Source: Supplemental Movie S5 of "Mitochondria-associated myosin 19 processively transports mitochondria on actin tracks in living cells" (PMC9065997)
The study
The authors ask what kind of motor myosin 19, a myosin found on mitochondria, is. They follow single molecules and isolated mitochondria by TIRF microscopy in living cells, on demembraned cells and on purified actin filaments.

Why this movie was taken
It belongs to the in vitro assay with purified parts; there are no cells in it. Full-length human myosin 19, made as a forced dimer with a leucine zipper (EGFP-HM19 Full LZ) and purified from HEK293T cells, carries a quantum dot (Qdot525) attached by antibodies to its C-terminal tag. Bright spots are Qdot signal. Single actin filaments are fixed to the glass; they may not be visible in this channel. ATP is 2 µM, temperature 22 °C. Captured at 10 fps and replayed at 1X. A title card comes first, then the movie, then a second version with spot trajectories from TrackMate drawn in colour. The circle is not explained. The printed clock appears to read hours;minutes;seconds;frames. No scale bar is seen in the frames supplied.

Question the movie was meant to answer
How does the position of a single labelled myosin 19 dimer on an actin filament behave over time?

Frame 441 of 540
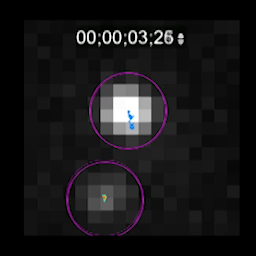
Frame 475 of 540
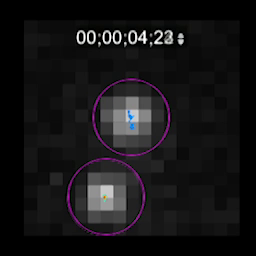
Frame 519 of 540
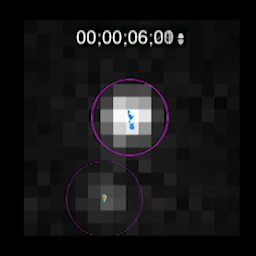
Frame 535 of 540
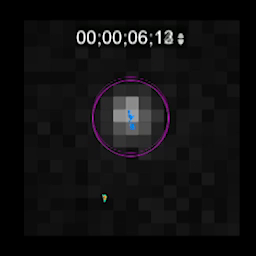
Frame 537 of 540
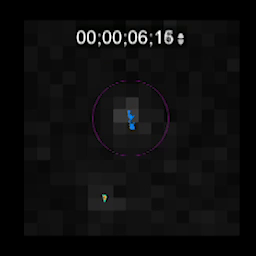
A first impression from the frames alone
The moving dimer reverses by one unit and locks onto a site it used before. Frames show the dimer holding the far site from about 3.1 s until at least 4.3 s. By about 4.7 s it has jumped back to near the site it left before its last advance, and it stays there about 2 s. The same shift is in the raw light of the first showing (frames 184 to 200). The lower Qdot relights around this time. Relighting should push the fitted centre outward, opposite to the move seen, and the new position persists when the lower Qdot is dark again (frame 535), so a neighbour artefact is unlikely. Established: a power stroke drives a myosin one way, so this cannot be an ordinary forward step. Inference: it could be a backward step, a slip with recapture, or two-state switching between neighbouring sites. The return site holds far longer than before, which may mean the heads rebound in a long-lived, perhaps ADP-held, state.

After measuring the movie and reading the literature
Walking myosin 19 takes one backward step
One myosin 19 dimer walking on actin jumps back by about one stride, to within a few nanometres of the place it had just left, and stays there until its light goes out; the source paper already plots and labels this very backward step.

No available movie can test the mechanism: there is no zero-ATP, ADP, single-headed or polarity-marked control, and this is one reversal among four steps of one dimer.

The dimer climbs an actin filament in strides and then goes back by one. Joint fitting of both quantum dots on the native camera pixels gives levels near 15, 51, 88 and 130 nm, then 90 nm. The move of about -40 nm falls between two consecutive camera frames and is at least five times any change in control windows within plateaus. The same method finds the three forward strides.

The neighbouring dot is dark on both sides of the jump and relights 4 to 5 frames later. Test spots injected at known places were biased by under 2 nm whatever the neighbour's brightness, and the neighbour itself did not move. The jump is therefore not neighbour light or drift. Both showings agree, but they come from the same camera frames.

Some measurements are less tidy. In the first plateau the fitted position follows the neighbour's brightness weakly (r 0.44 and 0.31). Correcting for this leaves the jump intact but separates return and earlier level by about 5 nm, so the same site is claimed only to that precision. The return level also creeps up by about 9.5 nm in its last seven frames (p about 0.04), unexplained. The clock runs fast, so the stay lasts about 2.4 s and ends with loss of the spot.

The event is in the source paper. Figure 8B is this molecule: its hand-read points follow my fit frame by frame (change correlation 0.87 and 0.91 at one alignment only), and the step is labelled -40. The authors count 10 backward steps among 101, mostly single. This one is among the three largest in Figure 8C as I read it.

A backward step by head release and rebinding is the best explanation, by analogy with myosin VI and with similar steps of myosin X and a plant myosin XI. Slip with recapture fits equally well at 10 fps. Both are inference.

The lock is not supported. About 12 of 45 published waits are as long or longer, an exponential with the published mean predicts 18%, and reported ADP release is too fast without added strain. The only remaining question is whether waits after backward steps differ from others, which needs the authors' 26 dots.

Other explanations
1. Neighbour light pulling the fit: tested and rejected for the jump (neighbour dark; injected spots biased by at most 1.7 nm). A weak first-plateau correlation remains and limits site identity to about 5 nm. About 0.01.
2. Drift or video artefact: lower Qdot still, jump present in both renderings and in the authors' own trace. About 0.01.
3. Full slip and recapture at a neighbouring site: fits equally; 10 fps cannot see brief detachment. About 0.2. Untested.
4. Two-state switching of the dimer or tail tether without rebinding one site back: less natural for a stride-sized move to a previously held level. About 0.05. Untested.
5. Long-lived ADP-held state: myosin 19 ADP release of 3.3 to 9.3 per second gives waits of about 0.1-0.3 s, so strain would have to slow it greatly. About 0.05. Untested. This concerns the stay and can accompany any of the above.
6. ATP-independent diffusion: three forward strides to one back argues against it only weakly with four steps; the paper's 91 to 10 argues more strongly. About 0.02. No zero-ATP movie.

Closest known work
Nearest: PMC9065997 (opened): the same event, labelled -40; nothing of the observation is left as new.
PMC5346999 (opened, keyword passages): same group, full-length forced-dimer myosin X with Qdot at 2 µM ATP, 62 backward and 731 forward steps, mean back step -31.4 nm, only single back steps. Different motor, same behaviour.
PMC3601099 (opened, keyword passages): myosin VI backward steps, rate independent of ATP, attributed to spontaneous leading-head detachment.
PMC8873201 (opened, keyword passages): plant myosin XI, backward steps about -28 nm (head) and -32 nm (tail).
PMC5599584 (opened, keyword passages): myosin 19 head kinetics; ADP steps partly rate limiting; no stepping.
PMC3777900 (opened, keyword passages): myosin 10 and 5a stepping; no passage on backward steps found.
Left over: only whether waits after backward steps differ, which one censored stay cannot answer.

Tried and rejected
Rejected for the jump: neighbour bias (dark frames, bright-only comparison, injected spots), drift (lower Qdot), rendering (both showings), noise (within-plateau windows). Rejected for the lock: unusual stay (exponential expectation and published waits). Not rejected: a small neighbour effect in the first plateau and a creep of about 9.5 nm in the last 7 frames (p about 0.04, unexplained, not a stride, not split by the authors). My first report called the creep noise and the showings independent; both were too strong.

